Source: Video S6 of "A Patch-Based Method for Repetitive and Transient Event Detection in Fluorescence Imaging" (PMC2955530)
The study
The authors develop software that counts fluorescent spots that suddenly appear or vanish, as distinct from spots that move sideways, and test it on synthetic sequences and on live M10 melanoma cells stably expressing Langerin-YFP, a trans-membrane receptor that is endocytosed and recycled.

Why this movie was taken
It is an example of a perturbed cell, transiently expressing a CFP-tagged Myosin Vb tail (motor domain deleted); Video S5 is the untreated TIRF counterpart. Grey signal is Langerin-YFP seen by TIRF, which images only a thin slab near the plasma membrane. The blue line is the automatic cell outline. Detected appearances are marked green, disappearances red. In the frames the image is at left; text, a frame counter and two graphs are at right: intensity inside (orange) and outside (gray) the cell, and the distribution of minimum patch distances with its fitted curve. Streamed at 100 ms per frame, 600 frames of 229×316 pixels, about 1 min. No scale bar.

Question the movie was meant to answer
Where and how often do Langerin-YFP spots suddenly appear or vanish near the plasma membrane in a cell expressing the Myosin Vb tail?

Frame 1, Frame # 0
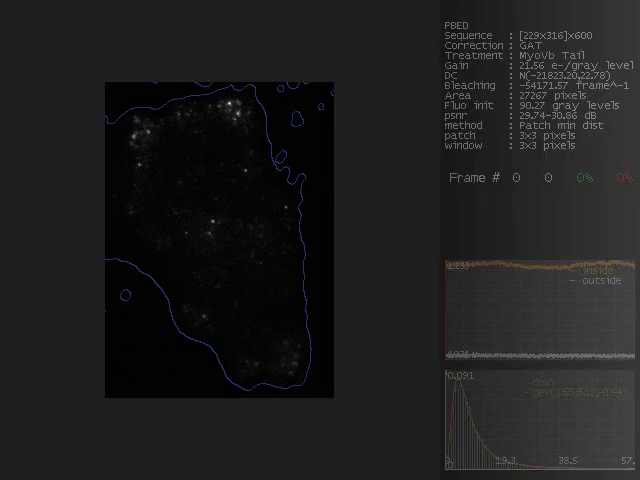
This melanoma cell carries Langerin-YFP, a transmembrane receptor that shuttles between the plasma membrane and internal endosomes. Endocytosis draws it inward. From other work, Rab11-positive recycling endosomes then send it back in vesicles that travel to the cortex, dock and fuse. Myosin Vb, an actin motor, binds Rab11a and its partner FIP2 through its tail [PMC6328864]. A tail without a motor should occupy those binding sites without pulling, acting as a dominant negative. What that does is debated: it could slow late recycling, or, if Myosin Vb mainly tethers endosomes to cortical actin, as proposed in HeLa cells, it could release them from the periphery [PMC2533098]. The experiment asks how often carriers still arrive at or leave the membrane. A sudden appearance could be a vesicle entering the TIRF slab, and a sudden loss could be fusion and spread of the receptor, or retreat into the cytoplasm.

At the start, Langerin is concentrated in a few discrete carriers rather than spread brightly over the membrane. The brightest gather in two groups near the cell's broad margin, with a few around the centre and a fainter cluster at the narrow opposite end, so carriers near the membrane are unevenly distributed. One frame cannot show whether they are docked, moving or newly internalised, and no events are counted yet. The CFP tail is not imaged, so its effect must be inferred.

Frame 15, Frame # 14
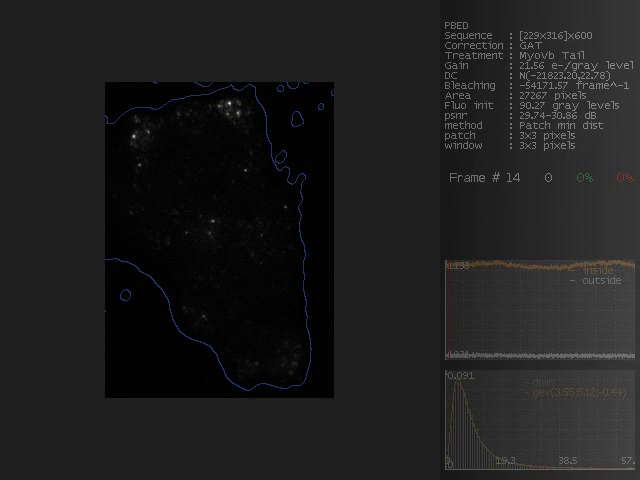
Over these 1.4 s most Langerin-YFP carriers stay where they were, so the receptor near the membrane sits in structures that are held in place rather than travelling freely. The isolated carriers along one side and the small central group keep their positions, and the brightest members of both marginal groups can be followed throughout. A small vesicle diffusing freely in cytosol would be expected to wander visibly in that time, so these are probably tethered to cortical actin or the membrane, or are endocytic structures still attached to it.

Not everything is still: in the group nearer the irregular edge, one elongated carrier draws in to a compact spot within the first second, as a short tubule retracting or a carrier sliding along its own axis would. In the other group, one carrier looks somewhat brighter. Small movements toward the membrane could do this, since TIRF brightness falls steeply with depth. No new carrier clearly bursts or arrives, and the event count remains zero. Overall stillness would fit a Myosin Vb perturbation, but ordinary docking would look the same over so short a time.

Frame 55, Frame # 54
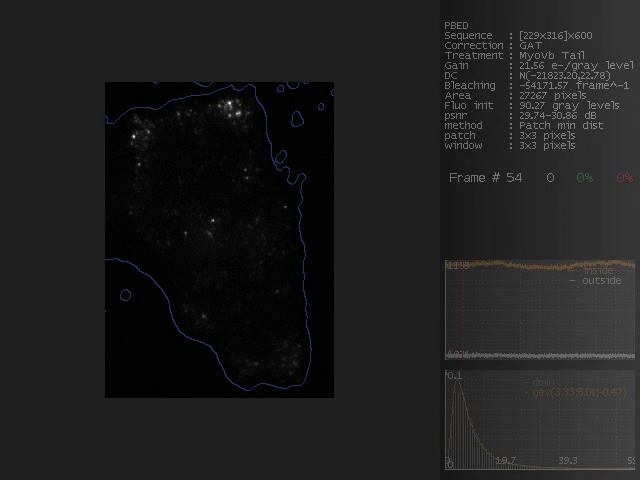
Langerin-YFP carriers are now reaching the membrane-adjacent zone, so the Myosin Vb tail, if it is acting here, has not stopped all delivery. Near the irregular edge, a second carrier appears beside a long-held one within about a second and then stays for roughly three more. Another appears farther along the same side at about 0.3 s, is bright half a second later, dims by about 2.5 s and recovers near the end a short step away. The pair's arrival and pause at a fixed spot fits docking or tethering without immediate fusion; the other looks more loosely held, moving in depth and slightly sideways. Clathrin-coated pits usually brighten over many seconds, so local endocytic assembly is less likely.

A third carrier, beside the central group, brightens over the first second or two, holds still, then is gone within about 0.4 s near the end. Fusion or retreat into cytoplasm could explain that loss; no spreading halo of receptor is visible to favour fusion. The marginal groups otherwise keep their places. The detector still counts zero, so these are visual readings, and an altered rate cannot be judged.

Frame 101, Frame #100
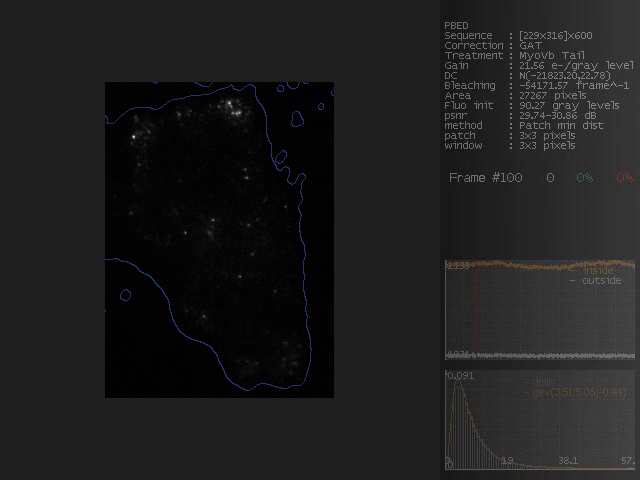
Langerin carriers keep entering the membrane-adjacent zone, now in the interior between the central group and the irregular side. One is faint about 2.4 s into this 4.6 s interval, bright within another second, then stays in place to the end. A second appears nearer the central group by about 3.9 s and is still there, and a third is visible between them only at the end. Appearing without a visible sideways track suggests approach from deeper cytoplasm, followed for the first by tethering or docking; no receptor spread indicates fusion.

The pair near the irregular edge is still together, so that earlier arrival has been held for well over five seconds. Such a pause could reflect slow progress from docking to fusion, perhaps worsened by the Myosin Vb tail, but an untreated cell is needed to tell. A carrier farther along that side brightens, then dims in place, probably from a small depth change. The counter remains at zero despite these visible arrivals, so it gives no event rate here.

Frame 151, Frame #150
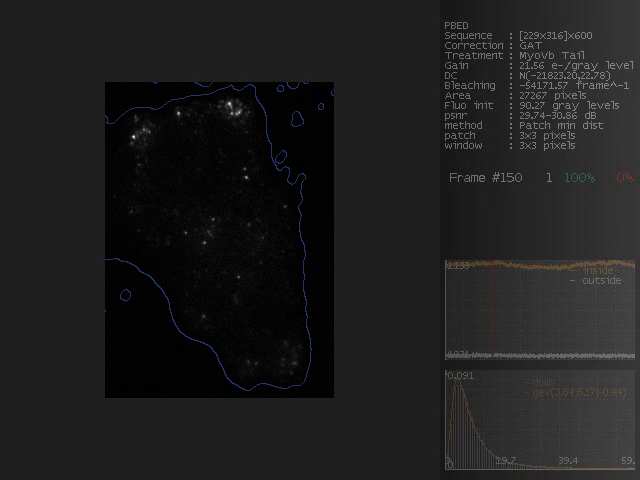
Langerin carriers reach the membrane-adjacent zone at two places in this interval. The detector scores its first appearance about 4 s in, and its ring falls in the marginal group farther from the irregular edge. There a carrier comes up from background in little over half a second and is still bright at the end, so this group gains a new, held member. At nearly the same time a second carrier appears beside the central group, absent at 3.8 s and near full brightness half a second later, without shifting sideways. That equally abrupt arrival is not scored. Entry from deeper cytoplasm followed by tethering fits both, so delivery persists despite the Myosin Vb tail.

Other carriers travel instead: between the interior and the irregular side, a faint elongated one glides lengthwise toward that edge over the first two seconds, then is lost. Directed motion of this kind suggests a cytoskeletal track, though none is labelled.

The interior arrivals seen earlier have diverged. The last to appear is gone within about 0.9 s, a brief visit with no visible receptor spread. The one nearest the central group fades gradually in place, and the first remains held. Between the two marginal groups, a carrier brightens over the first two seconds and holds its place, and the pair near the irregular edge has lasted another five seconds.

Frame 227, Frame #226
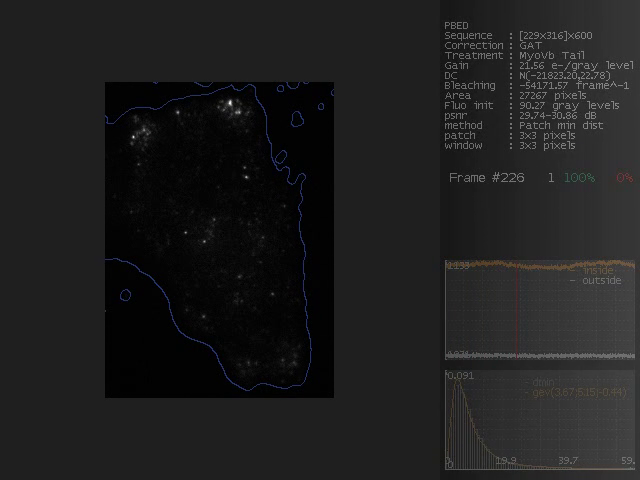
Over these 7.6 s, Langerin-YFP carriers mostly wait at the membrane rather than turning over. The pair near the irregular edge and the recent arrival beside the central group stay in place, extending tethering to about twenty seconds for the pair and roughly eight or nine for the arrival. The scored arrival in the marginal group farther from that edge also stays and slowly gains brightness. Slow progress from docking to fusion could follow if the Myosin Vb tail occupies its Rab11-linked binding sites, but stable docking in an untreated cell could look similar.

Several carriers fade gradually in place: one farther along the irregular side, one in the interior toward the narrow end, and, more mildly, the one between the marginal groups. Slow drift out of the TIRF slab or bleaching suits this better than fusion, which is usually abrupt. In the group nearer the irregular edge, one carrier becomes the brightest, probably by moving slightly closer to the membrane.

Near the same side, closer to the narrow end, a carrier emerges faintly at about 3.5 s, brightens in place to its peak by about 5.5 s, and is still there at the end. No sideways track leads to it, so it probably approached from below. It sits close to where an earlier carrier came and went. The detector count stays at one, perhaps because the rise is gradual.

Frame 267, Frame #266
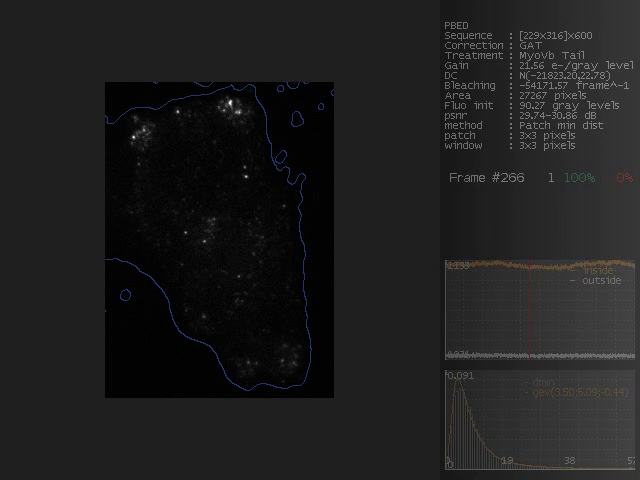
Langerin-YFP carriers at this membrane now divide into long-held and briefly visiting populations. The pair near the irregular edge has stayed together for about 25 s, and the arrival beside the central group for about 12 s, so both remain tethered without visible fusion. That persistence may reflect the Myosin Vb tail, but does not establish it.

The carrier noted late near the narrow end holds for a little over a second, then stretches and slides away toward that end, fading as it goes over about half a second. The sideways exit argues for transport away from its site rather than fusion there. A new carrier emerges between the central group and the concave side about 2 s in, without a sideways track, and brightens in place to the end, as expected for approach from deeper cytoplasm followed by tethering.

In the interior, between the central group and the irregular side, another becomes distinct at about 1.2 s and stays there to the end. The carrier between the marginal groups has recovered some brightness, so bleaching alone cannot explain its earlier fading; a small depth change is likelier. The count remains at one, so these changes go unscored.

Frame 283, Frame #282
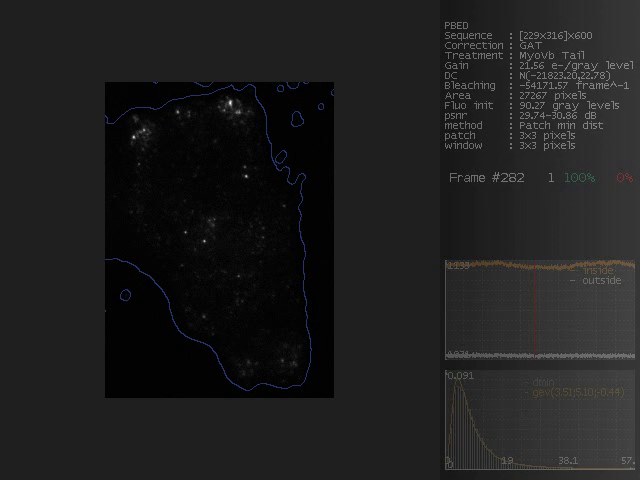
Another Langerin-YFP carrier has come within reach of the plasma membrane, between the two marginal groups and beside the carrier already held there. Only the long-held one is clear at first; the newcomer is faintly visible by about 0.8 s, then becomes distinct and stays in place to the end. No sideways track leads to it from the nearby marginal group, so approach from deeper cytoplasm followed by tethering is the likeliest reading, although a dim lateral move could be missed. This is further evidence that delivery continues in a cell expressing the Myosin Vb tail.

In the interior, between the central group and the irregular side, a carrier is clearest at about 0.3 s and lost within roughly the next half second. No receptor spread accompanies it, so brief contact and retreat remains as plausible as fusion. The pair near the irregular edge and the carrier beside the central group stay tethered. The count remains at one, so the new arrival has not been scored.

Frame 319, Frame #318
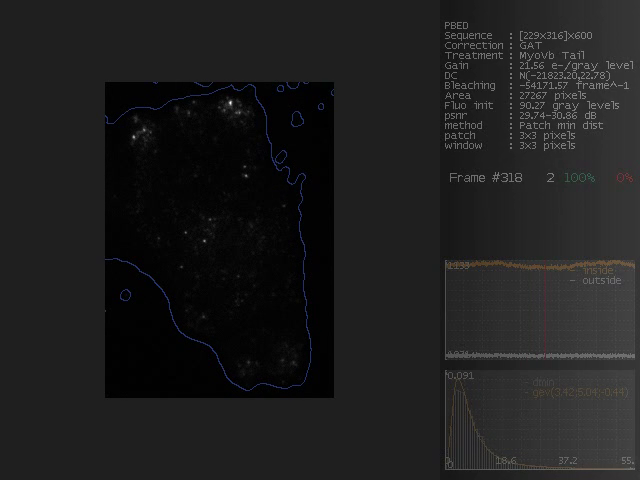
The carrier held for many seconds between the two marginal groups now leaves abruptly. Most of its brightness goes in about half a second, 2.6–3.1 s into this 3.6 s interval, and a dim, broader patch remains slightly to its marginal side. Fusion is usually this fast, but the patch lies to one side rather than forming a surrounding halo, so a carrier pulled aside and deeper explains it at least as well. Its recent neighbour holds steady, and another carrier appears still closer to the broad margin within the first half second and stays, so exchange continues at this part of the cell despite the Myosin Vb tail.

The detector logs its second appearance at about 0.5 s, with its ring at the outer end of the marginal group farther from the irregular edge. A carrier already there brightens by roughly 40% within two frames and settles back over about a second. That looks more like a brief approach to the membrane by a held carrier than a new arrival.

The carrier on the concave side stays in place, dimming and then brightening again. The pair near the irregular edge has now lasted about 30 s, and the arrival beside the central group about 17 s, so slow exit remains common.

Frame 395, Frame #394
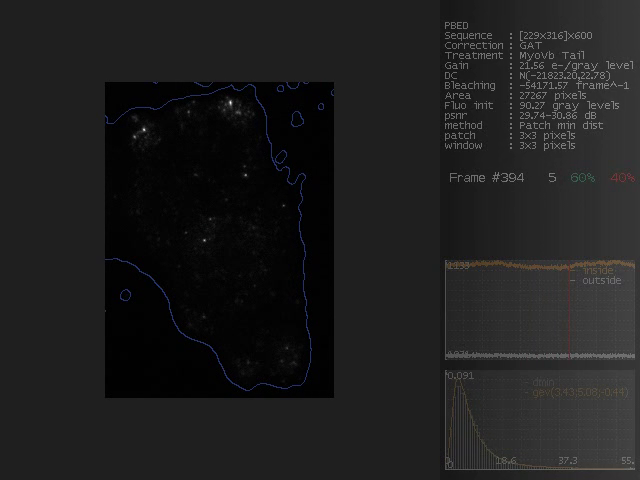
Langerin-YFP carriers leave the membrane-adjacent zone as well as reach it, and the detector scores its first disappearance here. About 2.7 s into this interval a carrier starts along a short straight path at the inner rim of the marginal group farther from the irregular edge, brightens as it moves, and is gone by about 3.6 s, with the red-coded event logged at its position. It is therefore a passing carrier, not a held one that fuses.

A briefer visit within the central group is scored at both ends: the carrier appears at about 5.4 s, shifts only slightly and is lost 1.1 s later. No receptor halo accompanies either loss, so retreat is at least as likely as fusion. The concave-side carrier fades over several seconds, while at the narrow end an unscored carrier appears at about 6 s and stays.

The pair near the irregular edge remains together, now for over 37 s; one member dims by roughly a quarter but does not leave. In the marginal group, the carrier whose arrival was scored near 14 s has brightened to become the brightest there, so it has been held for 25 s, probably settling closer to the membrane. Long tethering and short visits thus coexist, and only an untreated cell can show whether turnover is slowed by the Myosin Vb tail.

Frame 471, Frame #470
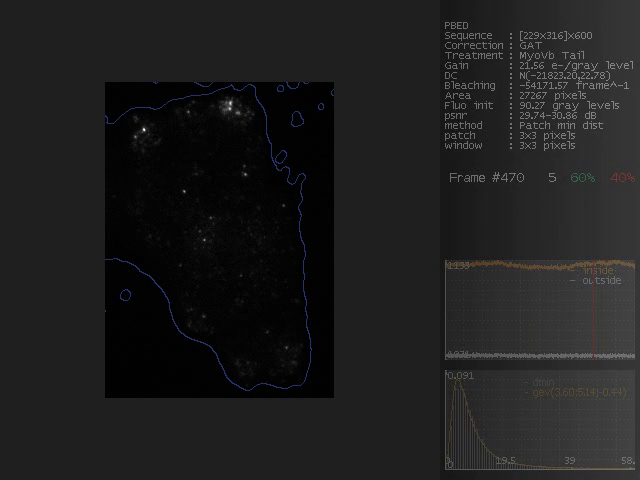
Langerin-YFP carriers still reach the membrane and hold there late in the movie. A new one comes in through the interior, between the central group and the broad margin. It is faint at about 1.6 s into this 7.6 s interval, distinct by 2 s, dims briefly, then brightens over the next second and stays, brightest at the end. While brightening it creeps sideways by a few times its own width before settling. It therefore probably reaches its site along or just beneath the membrane as well as from deeper cytoplasm, and the gain in brightness suggests it ends up closer to the membrane.

Near the irregular edge, both members of the pair are still present. The fainter one dims by about a quarter near 3 s and recovers by 5 s without leaving its site, as a held carrier moving slightly in depth would. Its brighter partner has now been held for roughly 45 s. Such slow exit may reflect the Myosin Vb tail, or ordinary long docking.

The brightest carrier in the central group dims by about half and partly recovers, again probably by a small depth change. The detector count stays at five, so the interior arrival goes unscored.

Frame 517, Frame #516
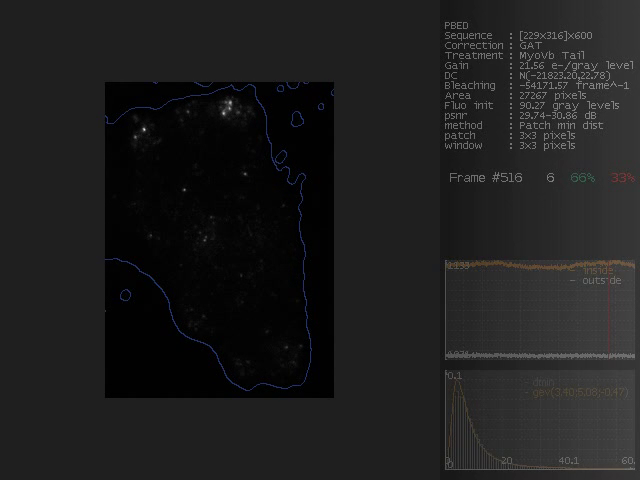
Langerin-YFP carriers are still being exchanged at the membrane, with two sites gaining a carrier as another empties. The detector scores an appearance at about 0.6 s in the marginal group nearer the irregular edge. A carrier there brightens by more than half within a second, goes on brightening and stays, so the dense group takes on a held member. Between the central group and the concave side, another becomes distinct by about 2 s and stays in place to the end, unscored. With no visible sideways track, approach from deeper cytoplasm followed by tethering is likeliest for both.

Near the irregular edge, the long pairing breaks up. At about 1 s the fainter member is drawn out into a short streak toward the broad margin and snaps back; a second spot then shows between it and its partner, and both fade to almost nothing by about 4 s. Stretching before loss suggests a carrier being pulled from its site, possibly in pieces, better than one completed fusion; no receptor halo appears. The brighter partner has now lasted about 50 s, and the late interior arrival also remains tethered.

Carriers farther along the irregular side and between the marginal groups fade gradually, favouring depth change or bleaching.

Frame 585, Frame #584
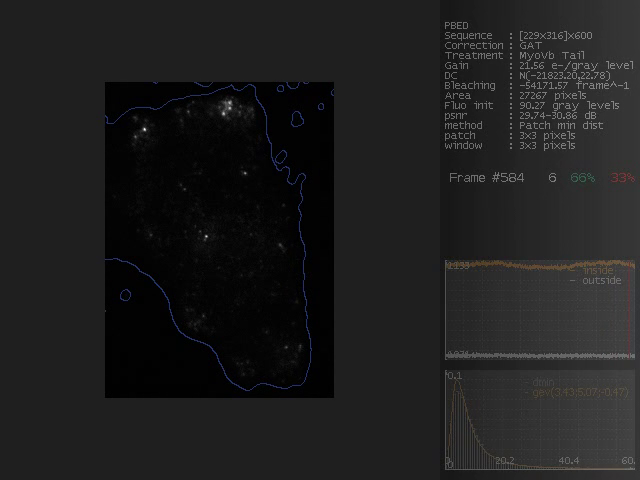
The interior Langerin-YFP carrier that arrived between the central group and the broad margin now loosens from its tethered state after about 15 s. It holds steady for roughly 5 s of this 6.8 s interval, loses about a third of its brightness within half a second, and keeps dimming to the end. Before that loss, a second, fainter carrier travels in from the direction of the broad margin, running along a nearly straight path several times its own width in about a second (3.2–4.1 s), and stops beside it. The faint neighbour is therefore a visitor rather than a fragment split from the first. So straight and fast a run suggests a motor on a cytoskeletal track, probably a microtubule, so long-range transport persists despite the Myosin Vb tail.

In the central group, one carrier brightens progressively from about 4.5 s without leaving its place, probably settling closer to the membrane. Farther along the irregular side, an elongated carrier appears within two or three frames in the last second and stays so far. Its shape could reflect a short tubule or two close carriers.

The bright survivor near the irregular edge has lasted about 56 s. The detector stays at six, so none of these visible changes is scored.

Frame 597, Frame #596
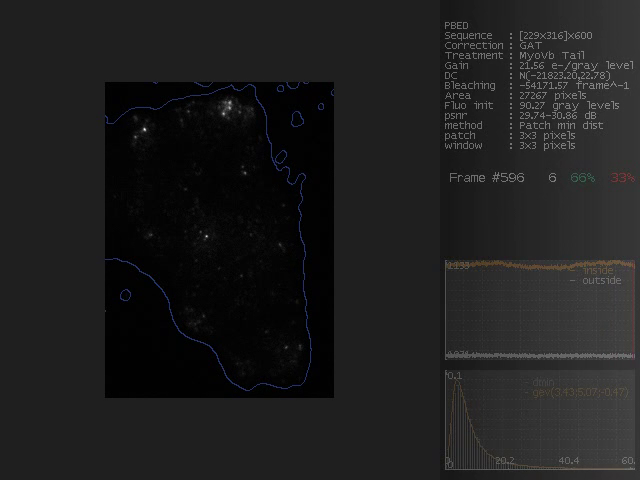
The interior Langerin-YFP carrier has not left by the end: it steadies at roughly a third of its earlier brightness, still at its site. The fainter carrier that ran up beside it is the one that goes, dwindling in place to nothing over about the first second. Its stop of some three seconds without a receptor halo fits a brief contact and retreat. The dimmed carrier has probably moved deeper or given up part of its receptor; nothing here separates the two.

Near the irregular edge, a faint companion reappears beside the long-held carrier in the last half second or so, close to the site that emptied earlier. A loosely tethered carrier returning toward the membrane, or a new one using the same docking site, would look alike. The long-held carrier, now at about 57 s, stays. The elongated carrier farther along that side keeps its place and shape with little loss, and the central carrier remains bright.

The count ends at six, four appearances and two disappearances in about a minute. Langerin signal inside the cell ends near its starting level, so the visible exchange causes little net loss. Sparse turnover with long tethering could reflect the Myosin Vb tail, but needs the untreated cell for comparison.

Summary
Langerin-YFP cycles between plasma membrane and endosomes. From other work, Myosin Vb joins Rab11 carriers through Rab11a and FIP2 [PMC6328864], and a motorless tail should compete for that binding. Over about 60 s this cell kept most visible carriers nearly still, in two persistent groups near the broad margin, a central group and a weaker cluster at the narrow end. Carriers still arrived: near the irregular edge by about 2 s, in the interior by 8–9 s, in one marginal group and beside the central group at 14 s, on the concave side and between the marginal groups at 25–28 s, in the interior toward the broad margin at 41 s, and in the other marginal group at 48 s. Some left within a second or two; others stayed. The early arrival near the irregular edge lasted to the end, about 57 s, and its partner until about 51 s. A minority moved sideways, including one fast straight run at about 55 s. No spreading receptor halo identified fusion. Long tethering may reflect the tail, but the tail's expected effect is itself debated: if Myosin Vb tethers peripheral endosomes, the tail should release them [PMC2533098].

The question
The detector counts six events in a minute, and its rings place them. Appearances fall at 14.0 and 28.7 s in the marginal group farther from the irregular edge, at 37.2 s in the central group, and at 47.6 s in the group nearer that edge. Disappearances fall at 35.0 s at the inner rim of the first group and at 38.3 s in the central group, where the 37.2 s visitor leaves. The 28.7 s event is a held carrier flickering brighter, and the 35.0 s loss ends a short run. By eye, carriers come and go more often, mainly in the interior, around the central group and along the irregular side; most are dim or gradual and go unscored.
In the untreated TIRF cell (Video S5) the same detector counts 66 events in 30 s, about 90% appearances, roughly ten times more per outlined area and time. Its spot pattern also changes faster: correlation over 10 s is about 0.3–0.4, against 0.7–0.8 here. Both fit slower turnover with the tail. However, this is one cell of each kind, and the control is far brighter (initial fluorescence about 3,480 against 90 grey levels; signal-to-noise about 37 against 30 dB), which makes events easier to score. Replicates matched for brightness are needed.

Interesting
First, the pair near the irregular edge stays together for nearly 50 s, and both members creep in the same direction by a little more than a spot width while interior carriers hold still. They are probably anchored to one piece of moving cortex. One is then drawn out, lost at about 51 s, and a faint carrier returns at 59 s. The motion is clear; the anchor is a guess. Labelling actin and Rab11, then disrupting actin, would test it.

Second, the marginal groups retain what reaches them: carriers scored there at 14 and 48 s stay to the end and become among the brightest. They could mark docking zones or clustered endosomes. Retention is clear; the cause is not. Photobleaching a group and watching whether bright carriers return, with a clathrin label, would separate these.

Third, departures take several forms: slow fading, sideways slides, and one abrupt loss near 31 s that leaves a dim patch to one side. The last is the best candidate for fusion, with low confidence. A pH-sensitive fluorophore on Langerin's extracellular side would report fusion directly, compared with untreated cells.

